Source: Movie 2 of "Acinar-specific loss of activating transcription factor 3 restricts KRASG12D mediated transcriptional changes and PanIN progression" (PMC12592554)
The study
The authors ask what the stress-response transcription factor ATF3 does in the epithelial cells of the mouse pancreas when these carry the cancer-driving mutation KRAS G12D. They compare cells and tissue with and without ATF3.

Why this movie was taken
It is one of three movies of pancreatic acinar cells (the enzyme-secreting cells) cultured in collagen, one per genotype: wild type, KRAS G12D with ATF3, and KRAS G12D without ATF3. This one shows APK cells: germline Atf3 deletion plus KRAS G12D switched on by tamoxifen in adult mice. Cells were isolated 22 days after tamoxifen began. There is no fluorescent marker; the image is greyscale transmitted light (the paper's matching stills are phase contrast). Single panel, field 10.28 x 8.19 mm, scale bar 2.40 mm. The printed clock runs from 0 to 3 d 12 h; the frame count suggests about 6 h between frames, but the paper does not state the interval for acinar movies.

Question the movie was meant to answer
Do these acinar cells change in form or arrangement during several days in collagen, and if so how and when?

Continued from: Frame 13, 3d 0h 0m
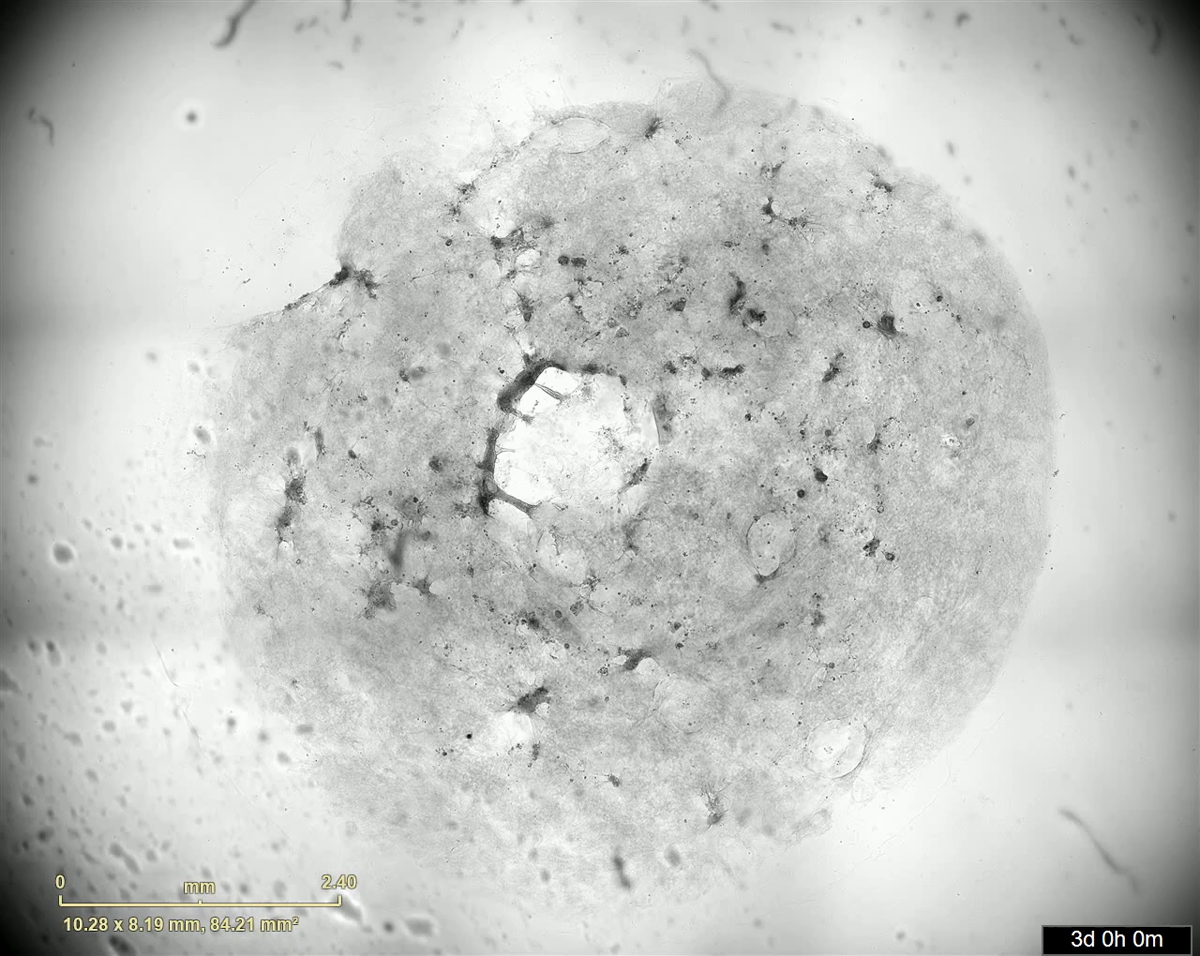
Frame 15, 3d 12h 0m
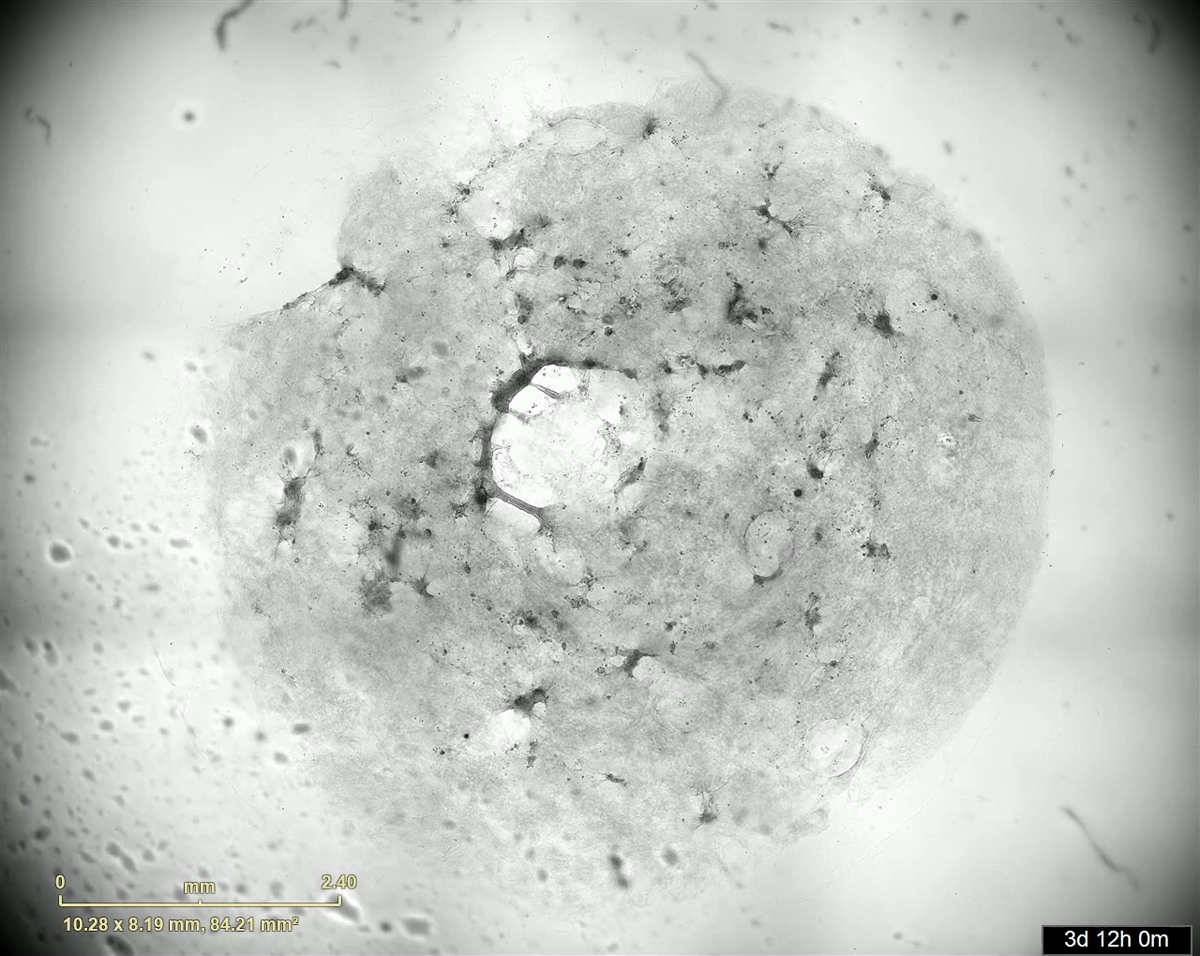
The APK cells consolidate their cords, and the change is slower than on day two: the band's darkest area, which nearly doubled between 48 and 72 h, grows by only about a tenth. Along the upper border of the clear area, separate dark clusters fuse into a smoother, thinner extension of the band, while the lower strut lengthens and frays where it meets the gel. Cells are probably joining through cadherins and crawling along collagen they have aligned by pulling. The two strands crossing toward the central sheet, in place since 48 h, persist, as expected of anchored cords under tension rather than brief protrusions.

Elsewhere, the two bodies up and to the right of the clear area join into one spiky mass by 78 h, and at the notch the bridged clusters form one continuous cord. A few compact round bodies persist, alive or dead.

Over 3.5 days, the APK cells clearly reorganised: they formed rings that enlarged modestly, then lost them to spreading, migration and contractile cords. Whether this reflects ATF3 loss, incomplete ADM or contaminating fibroblasts cannot be told from this gel without genotype comparison and lineage or duct markers.

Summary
Acinar cells are held in secretory clusters by junctions, polarity and a transcriptional programme that KRAS G12D destabilises. In collagen, their form also depends on integrin grip and actomyosin tension. These APK cells begin as small, dense, scattered clusters (0 h). From 6 h many become pale-centred rings, whose number about doubles by 12 h and holds to 24 h; tracked rings enlarge modestly, for example from about 80 to 115 µm by 36 h. Some clusters also migrate by 100 to 300 µm. The first clear traction shows at the gel's notch by 24 h. From 30 to 48 h most rings darken, spread or extend processes, so cells probably grip and pull the matrix. By 60 h cells and probably compacted collagen form a concave band beside the clear area, which absorbs a former ring. By 84 h the band is longer and clusters elsewhere are joined in cords. Pulling continues after the last bubble dissolves, which favours cell traction. A few compact bodies persist. Lumens, duct identity and cell type are inferred from form alone.

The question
Yes, the cells change both form and arrangement, but their identity is not shown. Comparing 0 and 24 h shows rounding and ring formation; 24 and 48 h, rings giving way to spreading clusters; 60 and 84 h, cords and bands. Early rings are compatible with ADM but reaggregation, swelling or focus could look similar, and fibroblasts could build cords. In the companion movies, wild-type rings come later, are most numerous near 48 h, persist and enlarge, with cords and holes appearing late in one region; KRAS G12D cells with ATF3 form rings by 6 h, lose nearly all by 30 h and build a wide network around a large gap by about 24 h. APK therefore follows the KRAS sequence more slowly and weakly, so ATF3 is not required for rings or cords but may speed the change. This is one gel per genotype, and the APK gel holds several-fold fewer large clusters, which alone could slow contraction. Matched density, replicates and markers are needed.

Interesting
First, the strongest cords form along free or thin collagen boundaries: the clear area, the gel's notch and a former bubble outline. Cells may gather where the matrix yields or concentrates tension. I am fairly sure of the pattern, less of the cause. Moulded holes, traction microscopy and myosin inhibition with blebbistatin would test it.

Second, rings are lost in more than one order. The ring beside the clear area dulls before it spreads, whereas the ring inside it grows a tail and elongates while its centre is still pale. Traction may break polarity in some and lumen failure come first in others; focus confounds individual cases. Confocal imaging of lineage-labelled cells with E-cadherin, KRT19, vimentin and cleaved caspase-3 would separate these.

Third, the gel margin recedes mainly where a spiky cluster holds it: about 0.3 mm at the notch and 0.2 mm at the top between 24 and 72 h, while most of the margin hardly moves. That favours local cell pulling over passive settling. Cell-free gels and embedded beads would confirm it.

